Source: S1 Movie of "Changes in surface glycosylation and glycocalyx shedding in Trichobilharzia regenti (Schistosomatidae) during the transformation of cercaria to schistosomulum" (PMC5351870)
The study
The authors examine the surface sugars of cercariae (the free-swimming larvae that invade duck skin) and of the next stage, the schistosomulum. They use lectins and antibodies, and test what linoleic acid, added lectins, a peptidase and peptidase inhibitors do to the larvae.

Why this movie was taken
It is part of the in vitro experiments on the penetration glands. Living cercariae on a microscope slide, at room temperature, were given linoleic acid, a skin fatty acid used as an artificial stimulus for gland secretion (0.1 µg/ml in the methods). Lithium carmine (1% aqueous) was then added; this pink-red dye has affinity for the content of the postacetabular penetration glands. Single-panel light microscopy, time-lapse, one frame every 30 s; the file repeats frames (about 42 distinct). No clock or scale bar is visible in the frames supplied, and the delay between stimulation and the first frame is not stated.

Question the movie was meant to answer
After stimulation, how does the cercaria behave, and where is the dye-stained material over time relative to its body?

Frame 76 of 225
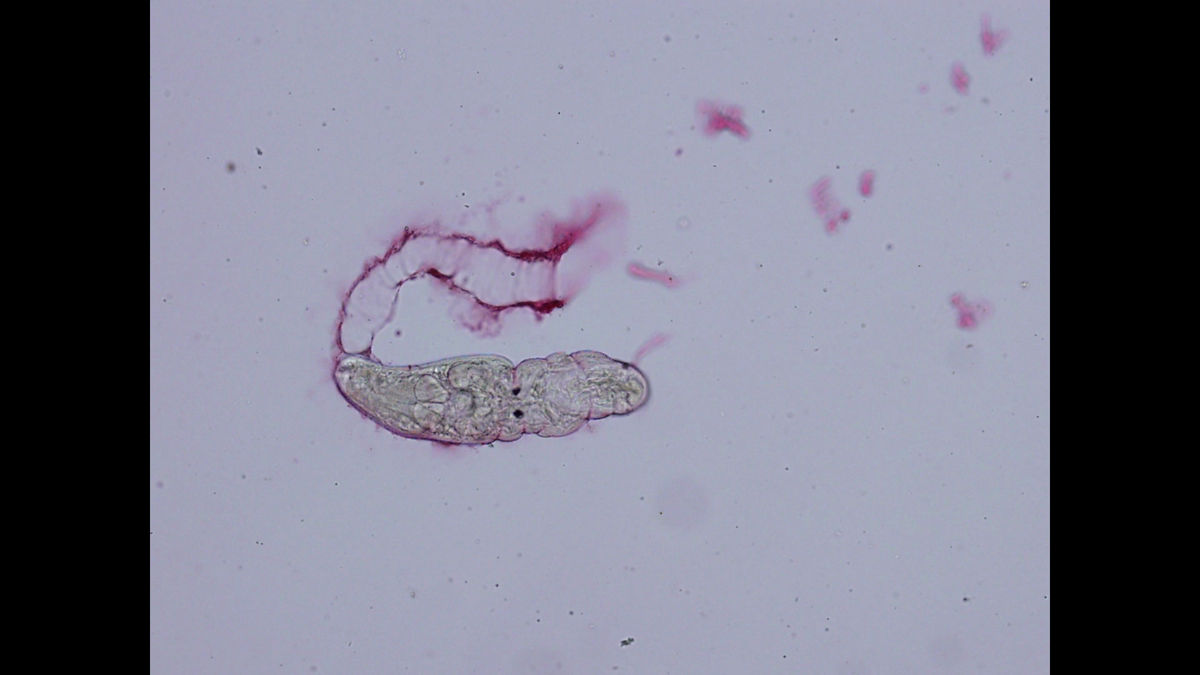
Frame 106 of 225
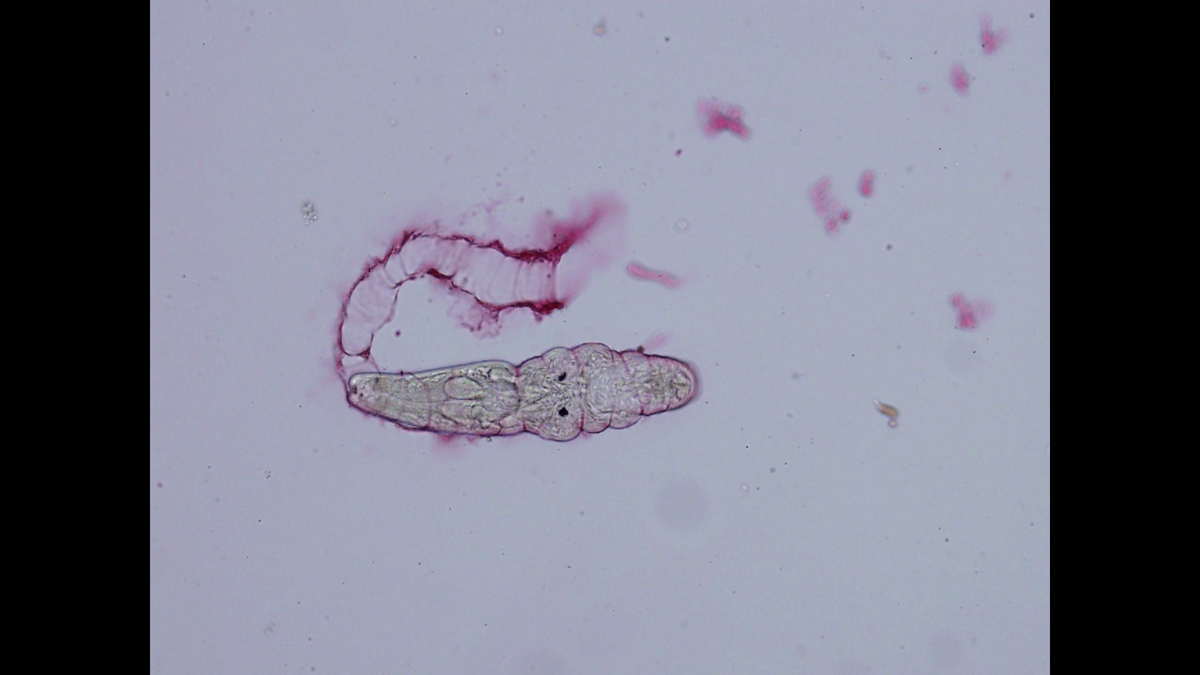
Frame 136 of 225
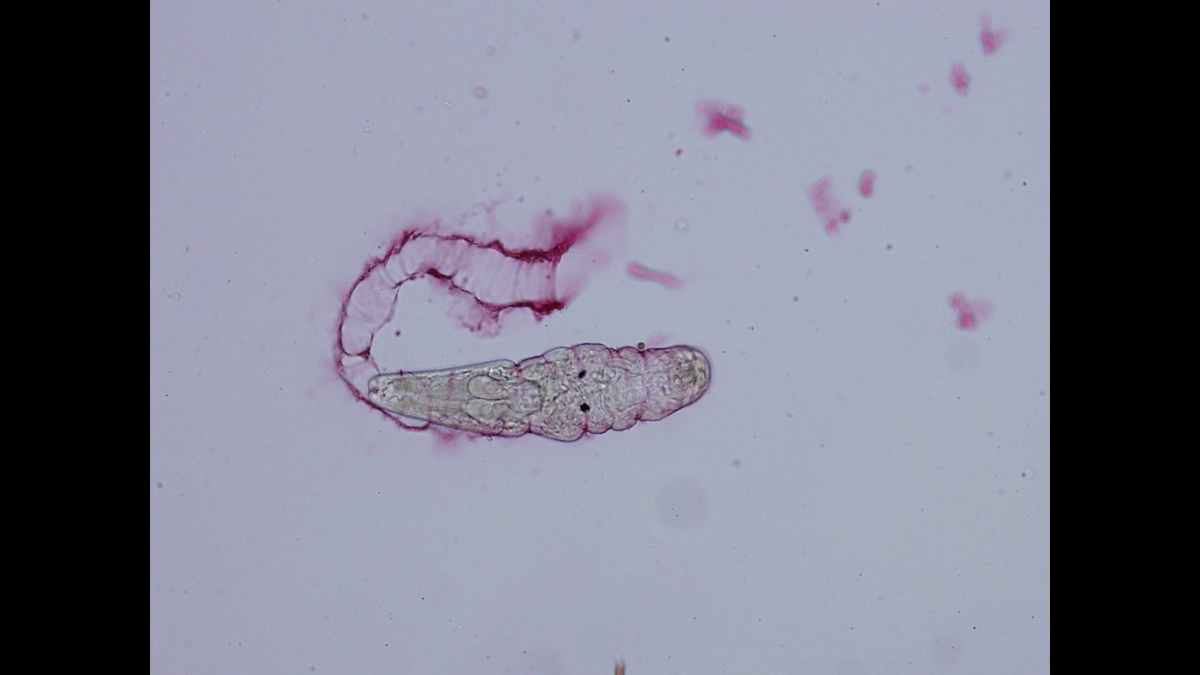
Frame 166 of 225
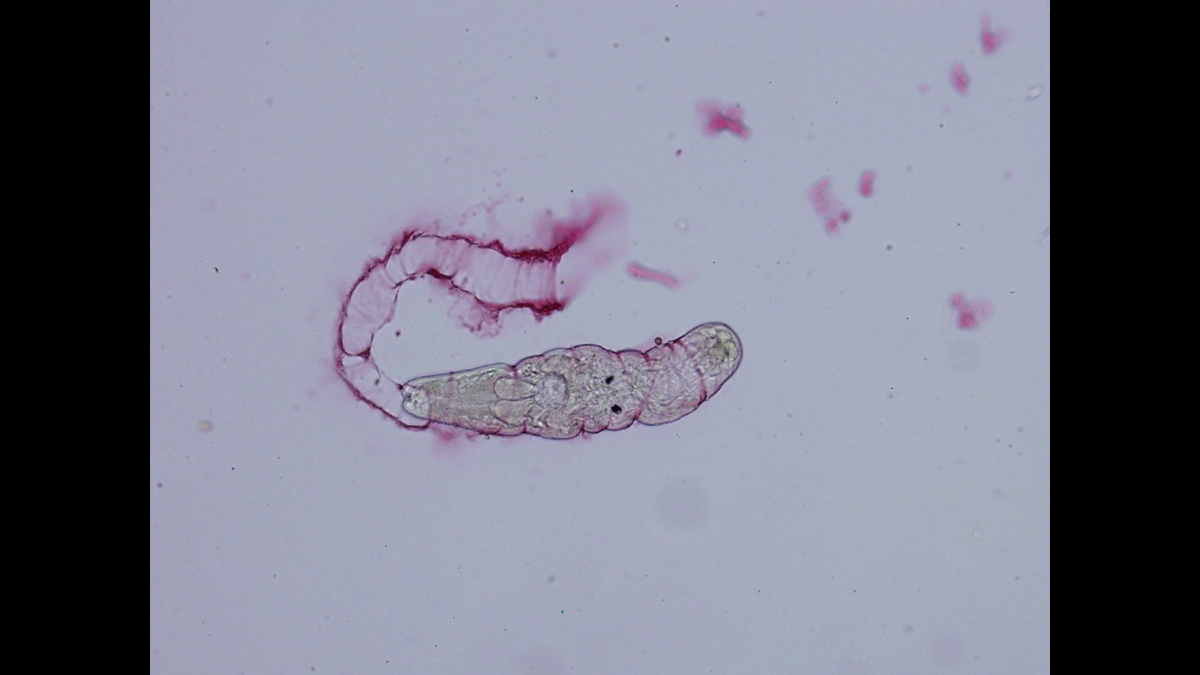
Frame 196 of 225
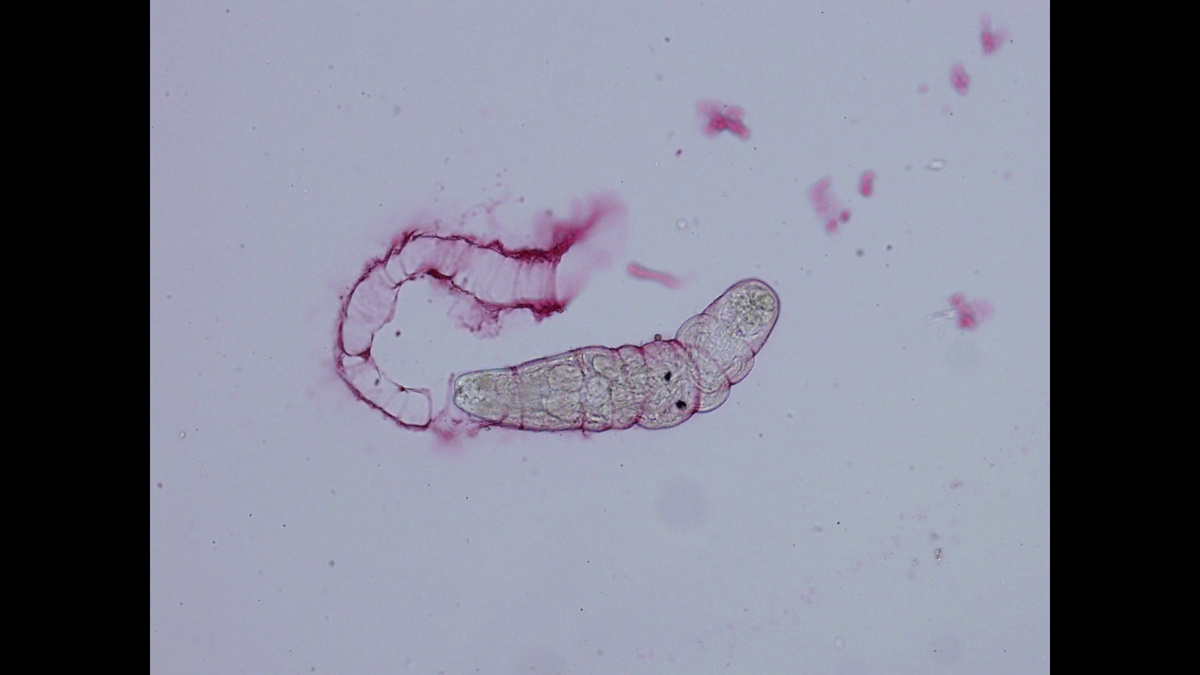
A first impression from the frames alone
A small particle on the surface acts as a natural tracer: it is carried forward in two short jumps, then stays fixed while the body slides past. Seen: a dark particle sits just behind the head at frame 76. Measured against the loose stained streak, it jumps forward slightly between frames 91 and 106 and again between 140 and 152. It then barely moves to frame 213, while the eyespots advance about a third of a body length and come almost level with it. Inference: the particle is stuck to the covering, which is first dragged by the head and then locks to the slide. This is more direct than the creases, because a muscle contraction cannot hold a particle still. It suggests that fresh coat is mobile for a minute or more before it sets. Caveat: the particle looks solid in early frames and ring-like from frame 152, so a focus change or a swap of particles is possible.

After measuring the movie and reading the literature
Speck rides sticky coat, then worm slides past
In one parasite larva, one speck stuck to the surface moved forward with the head in two steps and then stayed put while the worm crawled about a third of its length past it; stained coat near the speck mostly moved and stopped with it, but one speck cannot show that the coat sets.

A stimulated larva lays sticky gland products on itself, is glued to the slide, and crawls out of the stained sleeve. The first reader proposed that a speck on the inner flank traces this covering: dragged by the head while fresh, then locked.

Limits first. This is one speck on one worm in the only movie, with fifteen distinct pictures 30 s apart. Hardening of the coat cannot be tested, and the speck's identity cannot be proved at the step where it changes from solid to ring-like, when the focus also changed.

What is seen: slide-fixed dots wander by at most 0.6 px. Against the slide the speck goes forward in two of nine steps, by 12.4 and 21.3 px, and in the last four steps stays within 5.2 px, while the eyespots advance 100-114 px, rather under a third of the body. A matching spot lies on the head tip one picture before the reader's first frame and is absent before that. Fig 3D, apparently the same worm a little later, still shows the speck in place.

Does the covering move with the speck? In the larger jump the fold beside the speck stays still on both flanks, which I first took as evidence against. The test of the stain ahead of that fold came out the other way: it shifts forward by about 15-17 px on the upper flank and 20-21 on the lower, in six of six windows, with no match at zero. Before and after that step the upper-flank stain rests, as the speck does. So front material probably moved ahead of a fixed fold, and was then left behind.

Several measurements go against or fail to support this. In the first jump only the lower flank agrees (+15 px); the upper gives no clear answer. The lower flank is ambiguous just after the second jump. Two-dimensional patches prefer +18 px only slightly over no movement on the upper flank. Fold positions ahead of the fixed fold hardly change. The stain may have been riding on the body wall in that step, and fold formation could mimic a shift.

The setting claim is weaker still. The speck rested for about 60 s while the eyespots advanced about 20 px, then moved again. Dragging when the head stretches and slipping when the body follows explains that without hardening. The last resting place is also the head of an old streak stuck to the slide, which may be the real anchor.

The sliding through a sleeve is already reported in the source text and its Figs 3-5. What is left as new is a single, suggestive case of the front covering being carried forward before it is left behind.

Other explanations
1. Mechanical stick-slip, no setting: material is dragged when the head stretches (tip 721 to 738 at the second jump) and left when the rear is drawn up (eyespots +20 px at f120-150 with particle still). Explains the pause better than setting. About 50% as the mechanism behind the jumps.
2. Particle rolls or hops on the surface. For: the -3.9 px settling and a small gap at f180. Against: nearby stain shifts by nearly the same amount in the second jump. About 20%.
3. Swap of particle between f150 and f165. For: solid-to-ring change; drifting debris is present. Against: same size, never two at once, and whole-picture focus changed at that step. About 20%.
4. Particle held at the end by the old slide-fixed streak and not the coat. For: final place (658, 340) is at the streak head, about (660, 338), in place since f60. Not excluded, about 30%.
5. Particle resting only on slide or coverslip throughout. Excluded for f75-f165 since it moves with the worm.
6. Stage drift. Excluded.
7. Stain-pattern match at f150-165 produced by newly formed folds and a smooth gradient, not material movement. Not excluded; r stays 0.85-0.95 over several pixels of shift.

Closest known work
PMC5351870 (source; opened): nearest. Same tunnel and sleeve-like shedding, same worm. Left as new: tracking of one particle and the stain, showing front material carried forward in steps ahead of a fixed fold before being left behind.
PMC3171358 (opened, word search only): T. regenti glands; the one passage returned concerns pH, nothing on particle movement or adhesion.
PMC3849649 (opened, word search only): gregarine gliding; describes mucus trails and cites bead translocation. Same use of surface particles as tracers; different organism and mechanism.
PMC3406075 (search result only, not opened): sporozoite TRAP carried back and shed; different mechanism.
No cercarial bead or particle tracer study found in open PubMed Central titles and abstracts; older closed literature not searched.

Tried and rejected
My first draft took the still fold at x about 643 as proof that the coat did not move in the second jump; a check showed the stain ahead of it did shift, so that argument is withdrawn. Wider windows that include the fold gave +29 and +21 and are unreliable because the fold can match its neighbour. Fold peaks in a check ahead of the fold (upper 668 to 675, lower 668 to 669) suggested little movement and disagree with; they may be different folds. The loose streak as ruler was rejected because its near end is bent and overrun; the streak measurement in a check is contaminated by the body rim. The first slide-dot control was misplaced and failed; repeated correctly in a check. Debris counts in a check include clot texture. Tip positions in a check include blur; only changes are used. Literature searches 15, 21, 22 gave remote parallels only.

